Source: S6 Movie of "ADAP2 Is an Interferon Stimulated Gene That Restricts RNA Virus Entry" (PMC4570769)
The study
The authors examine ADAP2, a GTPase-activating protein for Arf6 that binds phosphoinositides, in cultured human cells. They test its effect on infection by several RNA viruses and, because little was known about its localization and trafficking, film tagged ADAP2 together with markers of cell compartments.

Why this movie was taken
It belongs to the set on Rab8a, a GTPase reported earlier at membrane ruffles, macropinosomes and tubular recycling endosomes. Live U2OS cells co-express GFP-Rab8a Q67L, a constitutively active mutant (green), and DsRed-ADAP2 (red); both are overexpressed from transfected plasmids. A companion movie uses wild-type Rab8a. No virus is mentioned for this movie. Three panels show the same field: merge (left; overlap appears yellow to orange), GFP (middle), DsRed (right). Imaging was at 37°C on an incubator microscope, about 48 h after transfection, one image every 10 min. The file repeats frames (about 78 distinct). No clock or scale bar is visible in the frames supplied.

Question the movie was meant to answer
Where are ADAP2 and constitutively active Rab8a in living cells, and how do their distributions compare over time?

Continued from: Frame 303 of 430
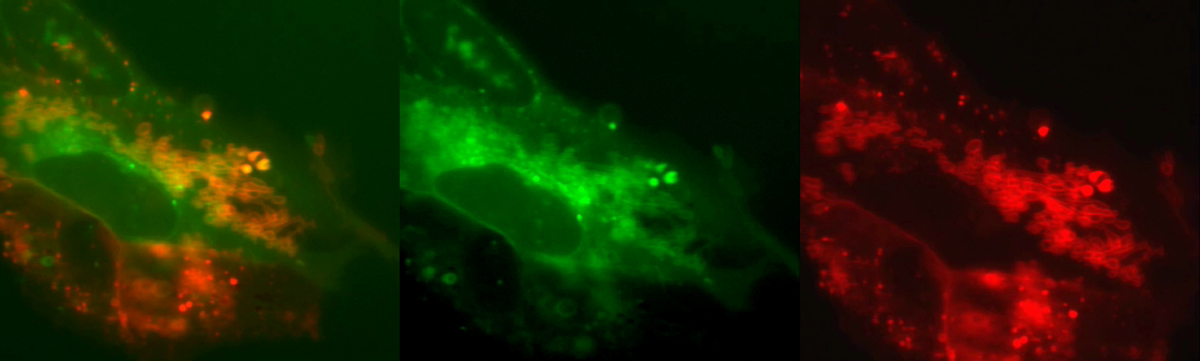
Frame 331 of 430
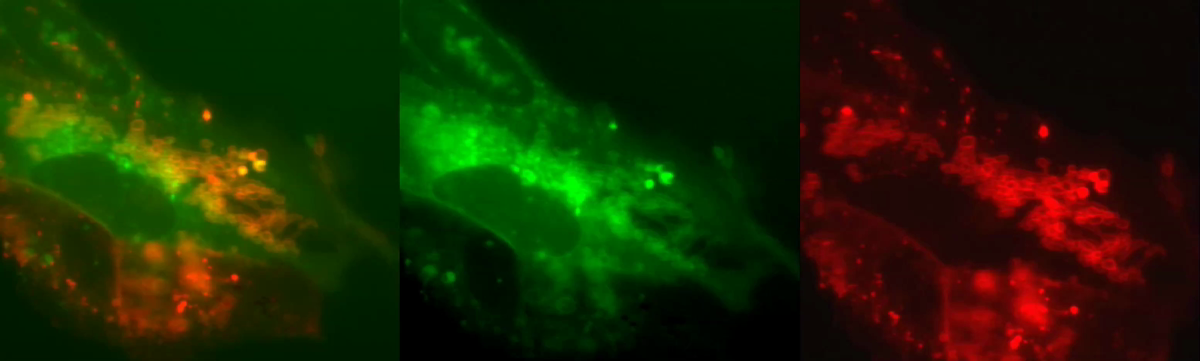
Active Rab8a is gathering into a denser mass beside the nucleus. The beaded rows along the nuclear edge have become broad, bright clumps, and a distinct round Rab8a vesicle now lies against the nucleus where the rows ran. Vesicles may have clustered or fused, though a slight focus shift could also blur beads together, and the whole Rab8a signal is somewhat brighter in this exposure. Sharing differs along this edge. The large clump at the crowd's inner end coincides with ADAP2 vesicles, whereas the strip touching the nucleus and the main perinuclear focus remain poor in ADAP2.

Farther out, ADAP2 marks a short column of vesicles projecting from the crowd above the nucleus, and Rab8a shows a fainter matching projection, suggesting that co-labelled membranes move together. More ADAP2 outlines are rounded rings, continuing the relaxation seen earlier, while gaps persist toward the outer tip.

The bright co-labelled group persists, but its large curved ADAP2 vesicle is replaced by smaller rings, so individual members do remodel. The isolated vesicle keeps its shared spot, while the dim round body beside it is lost from view. A single step, probably 10 minutes, separates these views.

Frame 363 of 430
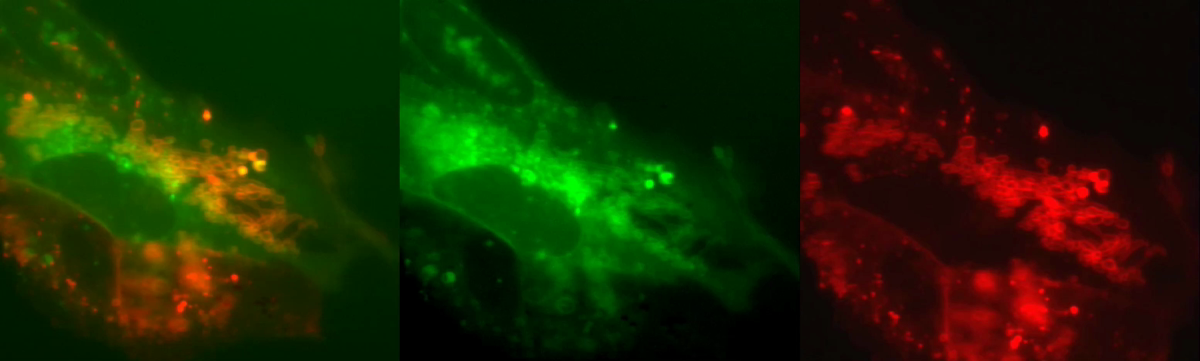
The cells show no detectable change over this stretch. The ADAP2 rings, the gaps toward the outer tip, the co-labelled vesicles and the denser Rab8a Q67L mass beside the nucleus all keep their place and shape, so this is most likely one exposure held by repeated frames. It cannot show whether the Rab8a clumps persist or disperse.

The held view does add one detail. On the crowd's outer edge, a small ADAP2 ring is joined to the other vesicles by a thin stalk. This could be a tubule linking two membrane compartments, as expected in an endosomal system that exchanges membrane through tubules, or a narrow vesicle lying between them. A single exposure cannot tell whether the ring is budding, fusing or being pulled outward.

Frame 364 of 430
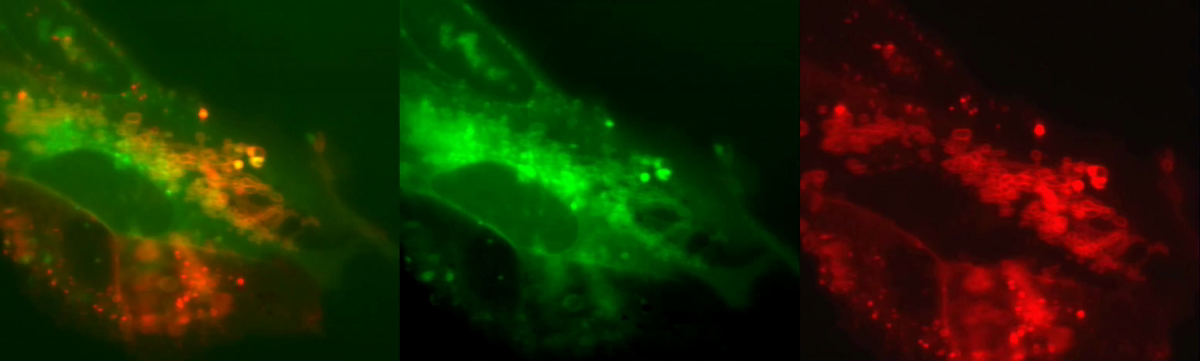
The shared vesicle crowd has remodelled in one step, probably 10 minutes, and mostly toward its outer tip. ADAP2 loops there have parted around a wider, rounder dark space, and those along its lower side have drawn together into a slanting band. Rab8a Q67L borders the same space but is depleted inside it. This could be a swollen vacuole pushing vesicles aside, or vesicles rearranging around a gap, because no continuous limiting membrane is clear.

The stalked ADAP2 ring persists, keeping its size and distance from the crowd. This supports a lasting tether or tubule over a chance neighbour, with no sign of budding or fusion. Above the nucleus, the ring topping the vesicle column has flattened and its connection to the crowd has thinned.

Rab8a's dense clumps along the nuclear edge have loosened into smaller beads without losing brightness, so that gathering was probably reversible clustering rather than extensive fusion. ADAP2 still covers the Rab8a-rich region at the crowd's inner end, but is sparse in the strip touching the nucleus. The bright co-labelled group again outlasts the changes around it.

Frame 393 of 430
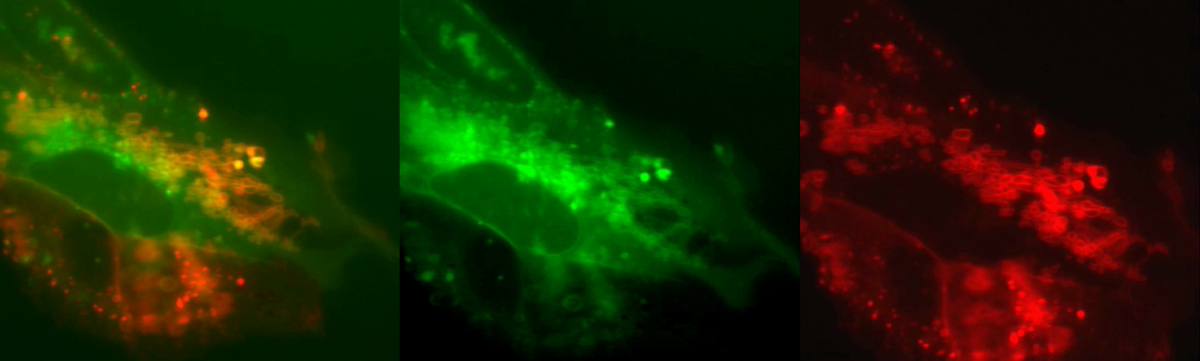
The cells show no detectable change over this stretch. The ADAP2 loops, the stalked ring, the bright co-labelled vesicles and the Rab8a Q67L beads along the nucleus all keep their place and shape, so this is most likely one exposure held by repeated frames. It cannot show whether the dark space near the outer tip is growing, shrinking or being crossed by vesicles.

The held view does bear on what that space is. Rab8a also gives a diffuse signal through the cytoplasm and nucleus, probably a soluble pool, yet it is dimmer inside this space and in a smaller void just beyond the tip, which ADAP2 partly borders as an arc. A gap filled with cytosol should carry the diffuse signal, so fluid-filled vacuoles now seem somewhat more likely than gaps. However, several separate ADAP2 loops line the larger space, with no single continuous membrane, and locally thin cytoplasm could also look dark.

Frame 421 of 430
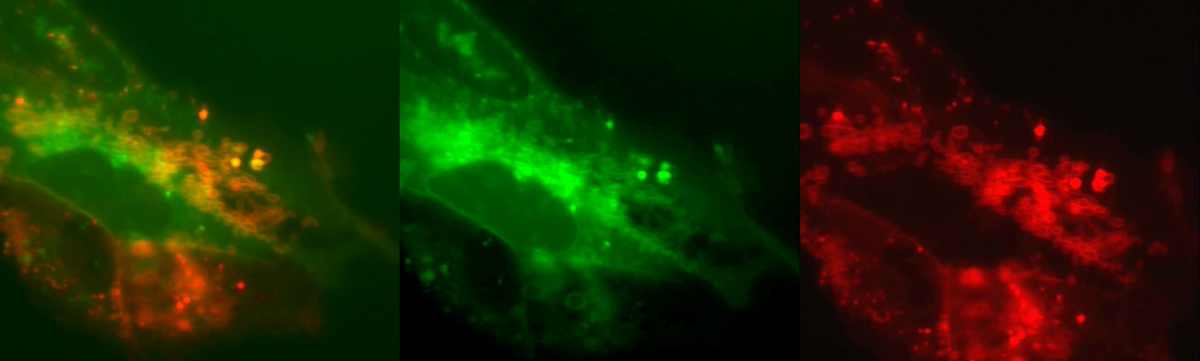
The vesicle crowd has remodelled again in one step, probably 10 minutes, and then shows no further change, as expected of a held exposure. Faint ADAP2 loops and thin Rab8a Q67L strands now cross the dark space near the outer tip, although it stays as depleted of Rab8a between them. A stable vacuole would exclude such membranes, so my lean toward one is weakened: this was probably a gap that vesicles entered, although a vacuole that fragmented, or vesicles lying above it, would look similar. The separate void just beyond the tip has enlarged as the crowd withdraws.

Closer to the nucleus, ADAP2 vesicles have bunched into denser clumps separated by a cleft, again favouring redistribution over growth. The stalked ring keeps its connection, supporting a lasting tether.

In the bright co-labelled group, the open, thick-walled ADAP2 outline has become a compact crescent with a small, fainter ring beside it. The vesicle may have shrunk or folded, or simply turned, so the group persists while its members change shape. Rab8a's perinuclear field remains dense, but ADAP2 signal now overlaps more of it, as vesicles close in from both sides. In the neighbour, several sharp ADAP2 dots have given way to haze, through movement or a focus shift.

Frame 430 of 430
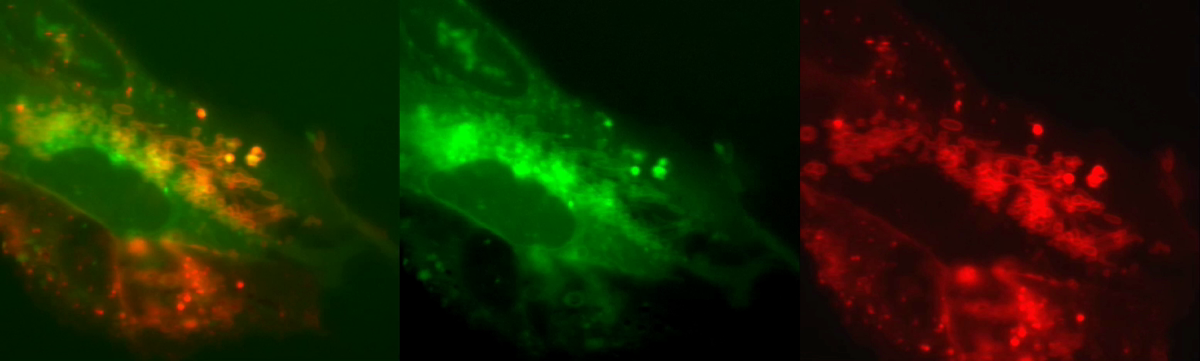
The shared vesicle crowd is regrouping once more. ADAP2 vesicles near the bright co-labelled group have compacted into two dense clumps, while a small rounded space opens between loops above them and the outer-tip loops remain. The bright vesicles shift slightly inward together while the isolated spot barely moves, suggesting local movement or shared tethering. The faint ring beside their crescent is now tucked against it, by retraction, fusion or turning. The stalked ring persists, while the separate ring above the nucleus has flattened.

Active Rab8a has again condensed into bright clumps beside the nucleus, supporting reversible clustering. ADAP2 vesicles now overlie most of this perinuclear Rab8a, including the focus they had only flanked for most of the movie. A thin strip against the nucleus stays poor in ADAP2.

Overall, sharing is partial at first and grows. Both proteins mark many peripheral vesicles through repeated remodelling, and the crowd has withdrawn from the outer tip by about 0.4 of a nuclear length, further than the nucleus itself moved, while the cell-margin process stayed in place. The growing overlap therefore probably comes from vesicles gathering toward the nucleus, since they crowd together there. In dense widefield signal, however, vesicles lying above one another would look the same as shared membrane. Active Rab8a did not recruit ADAP2 to the focus early on, so other features such as membrane lipids probably contribute. Overexpression, and the lack of clear budding or fusion, leave the vesicles' origin and fate open.

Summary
The cells distribute active Rab8a and the Arf6 GAP ADAP2 over partly shared membranes that rearrange and draw together beside the nucleus over about two hours. The file holds 14 clearly different exposures, each repeated for about 33 frames; at 10-minute intervals they span roughly 130 minutes.

At the start, ADAP2 forms a dense peripheral band, marks cell borders and shares several round vesicles with Rab8a, whose brightest field lies beside the nucleus. By frame 91 ADAP2 clusters extend inward as a belt, and by 121–151 many separate ring-like vesicles are resolved, favouring packed endosomes or macropinosomes over ruffles. Between 199 and 265 loops flatten and stretch; by 298 they partly relax. Motor traction could do this, although movement during exposure could mimic it. Throughout, the crowd withdraws from the outer tip, by about 0.4 of a nuclear length in all, while the nucleus moves less than half as far the same way and the cell-margin process stays put. A second ADAP2 group gathers on the far side of the perinuclear Rab8a focus, which the vesicles overlie by 430.

A few bright co-labelled vesicles last throughout but become compact. No budding or ruffle closure is resolved, and one possible fusion is uncertain, so vesicle origin and fate remain unknown.

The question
The movie answers partly. ADAP2 and Rab8a Q67L overlap on peripheral vesicles throughout: frame 1 shows shared vesicles, frame 151 shows both proteins outlining rings, and frames 241, 331 and 430 show the overlap surviving rearrangement. Overlap also spreads inward. ADAP2 signal lies over about a quarter of the brightest perinuclear Rab8a at the start and about nine-tenths at the end: the clump at the crowd's inner end is covered by 241–331, the main focus only after 393. A thin strip against the nucleus stays poor in ADAP2. The neighbour has much ADAP2 with little Rab8a.

Their distributions are therefore related but not identical, and they converge. Crowded, overexpressed, widefield signals cannot prove that each overlapping membrane carries both proteins. In the wild-type companion, ADAP2 already overlaps roughly half of the brightest perinuclear Rab8a and does so throughout, so this overlap does not require the mutant. One field of each, with different brightness scales, cannot show what activation changes.

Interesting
1. A long-lived vesicle condenses. The isolated vesicle carries both proteins in a cap on a ring through frame 199, and the cap condenses to a bright spot at 232. A larger, dim round body stands beside the spot at 265–298 and is gone by 331. It may lose fluid while retaining both proteins, like a maturing macropinosome, or the dim body may be a surface bleb. A small adjoining ring is no longer separate at 151, so fusion is possible. Confidence is moderate for condensation and low for its cause. Test: pulse with fluorescent dextran and take fast z-stacks.

2. ADAP2 weakens at one cell border. The line between the central cell and its lower neighbour, sharp in frames 1 and 151, has about half its initial contrast by 331–430, while total ADAP2 signal does not fall. Bleaching is therefore unlikely. ADAP2 may move to internal membranes, or surface phosphoinositides may fall; focus or border movement also fit. Confidence is low to moderate. Test: film with a membrane marker and a PI(4,5)P2 sensor, then photoactivate border ADAP2.

3. The crowd gathers toward the nucleus and stays connected. Vesicles retreat from the tip beyond the shift of the nucleus, and a stalked ring persists from 363 to 430. Dynein would be a plausible motor, since it drives most long inward movements of early endosomes in other human cells [PMC3167862]; shape change of the cell could contribute. Confidence is high for the retreat, low for its cause and moderate for the tether. Test: fast confocal imaging with microtubule or dynein inhibition, plus correlative electron microscopy.

